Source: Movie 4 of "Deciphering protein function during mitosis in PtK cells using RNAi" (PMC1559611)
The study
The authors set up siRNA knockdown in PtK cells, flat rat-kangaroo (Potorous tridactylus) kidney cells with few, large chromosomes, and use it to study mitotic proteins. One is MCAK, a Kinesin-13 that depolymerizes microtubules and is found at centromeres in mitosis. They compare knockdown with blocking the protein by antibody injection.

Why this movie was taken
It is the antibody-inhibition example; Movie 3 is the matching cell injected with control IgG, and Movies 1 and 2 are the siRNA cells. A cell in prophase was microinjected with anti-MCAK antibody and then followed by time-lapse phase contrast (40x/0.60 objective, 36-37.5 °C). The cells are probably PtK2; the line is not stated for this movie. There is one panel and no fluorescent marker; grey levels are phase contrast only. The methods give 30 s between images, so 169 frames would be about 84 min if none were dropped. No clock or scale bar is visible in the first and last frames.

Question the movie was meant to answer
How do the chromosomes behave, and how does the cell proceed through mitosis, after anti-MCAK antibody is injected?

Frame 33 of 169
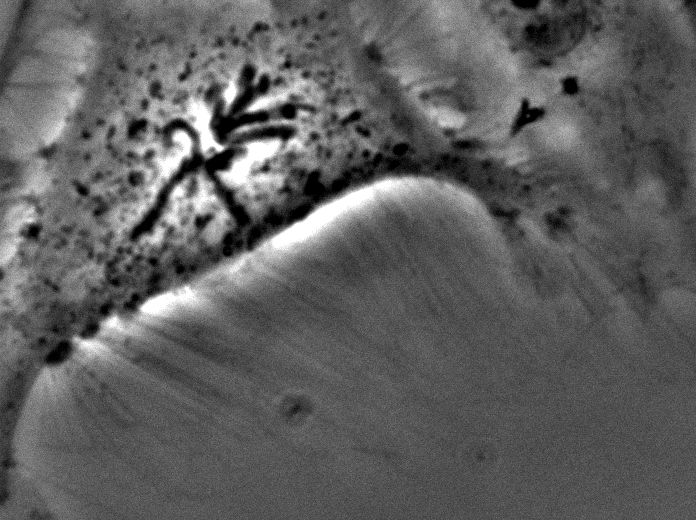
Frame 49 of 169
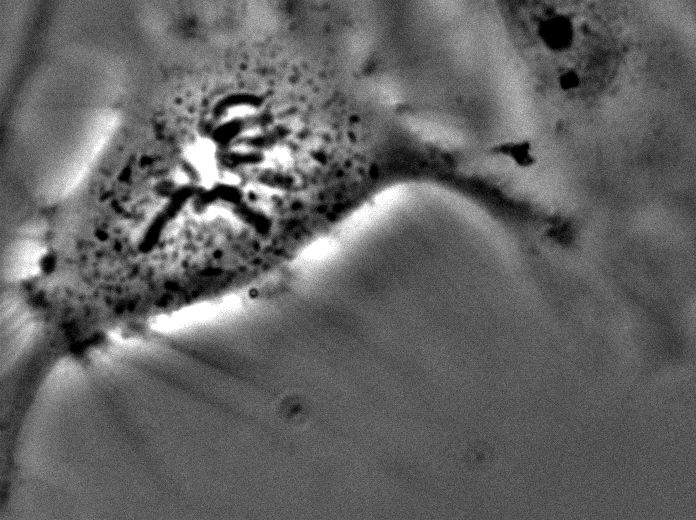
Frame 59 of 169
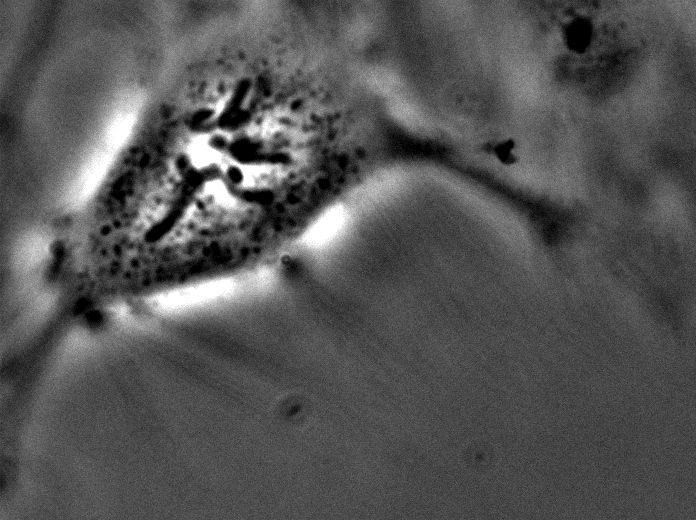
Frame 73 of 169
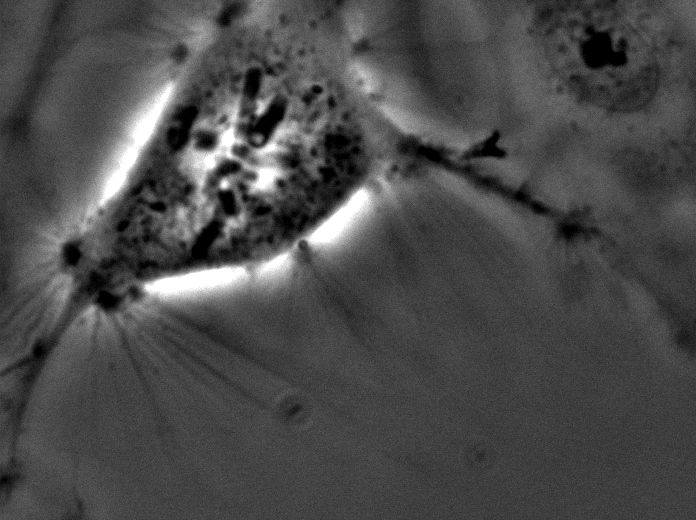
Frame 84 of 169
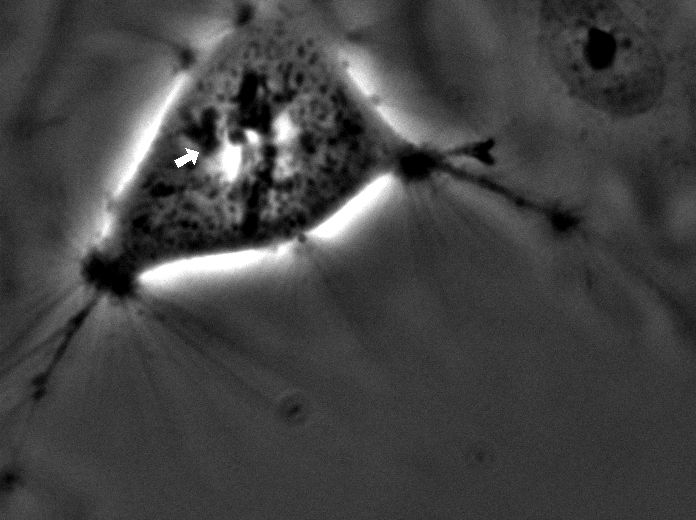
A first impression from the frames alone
Long one-sided chromosome fan converts late into a bipolar plate. Seen: for roughly 20 min (at 30 s per image) the chromosomes radiate mainly to one side of one clear zone, then bridge it from about frame 64, and by frames 77-84 a column has a clear zone on each side. Known: PtK spindles can start with poorly separated poles, and bi-orientation needs poles to separate and wrong attachments to be released. Inference: the slow step after anti-MCAK could be pole separation or spindle geometry, not only kinetochore error correction. That would be a different route to the apparent delay. Poles are invisible and one cell cannot separate this from normal variation.

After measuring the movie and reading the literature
Brief chromosome fan, not clearly late pole separation
In one kangaroo-rat cell injected with anti-MCAK, the chromosomes often lie between two clear areas, fan around one for a few minutes, and line up about half an hour after the nucleus opens; the poles cannot be seen, so the movie does not show whether they separated late.

The test that would decide this, pole-to-pole distance over time, cannot be run: poles are unlabelled, there is no z information, and there is one anti-MCAK-injected cell.

Part of the observation is there. By eye, around frames 50-58 the arms splay from one bright zone whose left side is empty. In frames 52-56 every setting agrees that no second zone lies across the chromatin. Chromosomes bridge the zone from about frame 64 and form a column with clear areas on both sides by 76-84. Matching figure 3's times by eye puts envelope breakdown near frame 21, so the column forms at about 28-31 min.

The long single-zone phase does not hold. In frames 27-46 two bright areas often face each other across the chromatin, at least as far apart as in 77-84, and arms also point left. The fan lasts minutes, not twenty.

Several measurements weaken my reading. With stricter masks the two-zone score falls to 48-56% in frames 27-31 and 28-32% in 37-41, and finds only 12% of frames 77-84, where two zones are plain. Early bright areas may be leftover nuclear space. Zone spacing dips in the middle of the movie, which would also suit poles approaching and re-separating.

Still, one bright zone does not demonstrate one pole. Shortly before this cell divides its chromosomes, by eye they again radiate around a central zone (frames 108-117), though the measurement there found two patches. Of three other movies, one (MCAK siRNA) partly shows a similar fan, interrupted by a jump. The IgG cell's early state is ambiguous, and the control siRNA cell does not show it. With one cell per condition, no link to MCAK can be claimed.

The paper reports the delay (32.3 versus 16.1 min), lingering chromosomes and repeated attempts, and plots more monopolar spindles after RNAi, but measured spindle length only at anaphase onset. MCAK is known to support bipolarity when Eg5 is inhibited. A preprint reports no effect of MCAK loss on centrosome separation, and incomplete separation at breakdown is common in normal cultures.

I favour an ordinary uneven prometaphase in a turning or tilted spindle plus the reported slow congression (about 50%, inferred). Late separation (20%) and transient pole approach (15%) remain open. What is new is only a description of one cell.

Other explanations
1. Poles close together after breakdown and separating only by about frames 60-77 (first reader). About 0.2. For: the real fan at 52-56/50-58; early zones could be nuclear space; monopolar prometaphase cells rise after MCAK RNAi (about 15% vs 3%, Fig 2I); MCAK loss hinders bipolarity when Eg5 is inhibited (PMC5509784). Against: opposed zones earlier and no net growth in zone spacing; no effect of MCAK loss on centrosome separation in one preprint (PMC11870468); incomplete separation at breakdown occurs in about 40-45% of cells in several normal cultures without changed timing (PMC3509025).
2. Early bipolar spindle whose poles approached near frames 47-60 and re-separated. About 0.15. For: two-one-two zone order and the mid-movie spacing dip; pre-formed spindles collapse after MCAK depletion with Eg5 inhibited. Against: no Eg5 inhibition here; view angle or chromosome redistribution gives the same picture.
3. Focus or display change alone. About 0.1. For: contrast drift and a plane change at 84/85. Against: the arms can be followed through frames 44-64.
Remaining 0.05: something else.

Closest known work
Nearest: PMC1559611 (opened), the source. Same cell and delay; reports congression defects; does not time pole separation or describe this fan. What is left as new is only the description of a short two-one-two zone sequence in one cell.
PMC11870468 (opened, preprint): MCAK loss delays congression; text says centrosome separation was tested with no effect; attributes the delay to centromeric MCAK. Differs: rapid relocalisation or overexpression in a cultured line, not antibody in PtK. Its Fig S1 was not viewed, and a second sentence says 'centromere separation'.
PMC5509784 (opened): MCAK and Kif18b promote bipolar spindle assembly and maintenance by limiting astral microtubules when Eg5 is low; no significant effect on prophase separation. Same idea as rival 1; differs in HeLa and Eg5 inhibition.
PMC3509025 (opened, review): incomplete pole separation at breakdown is common, is completed later and promotes misattachment. Cites PtK2 work I did not open.
PMC5832872 (not opened, search result only): prometaphase rosette as a typical early configuration.

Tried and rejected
One-sidedness (mean resultant length; largest chromatin-free angle): the IgG cell scores more one-sided (R 0.45-0.77; median gap 160-220 deg for frames 46-84) than the anti-MCAK cell (R 0.07-0.72; median gaps 40-110 deg). An edge-on plate lies to one side of its larger zone and granules enter the mask, so this was rejected as a measure of monopolarity. Two-zone score: failed its positive control in part (12-38% of frames 77-84) and depends on mask and circle; kept only beside what is visible. Zone spacing: capped by the circle, not pole distance. Figure images were not readable in run_python, so Fig 3 matching was by eye.

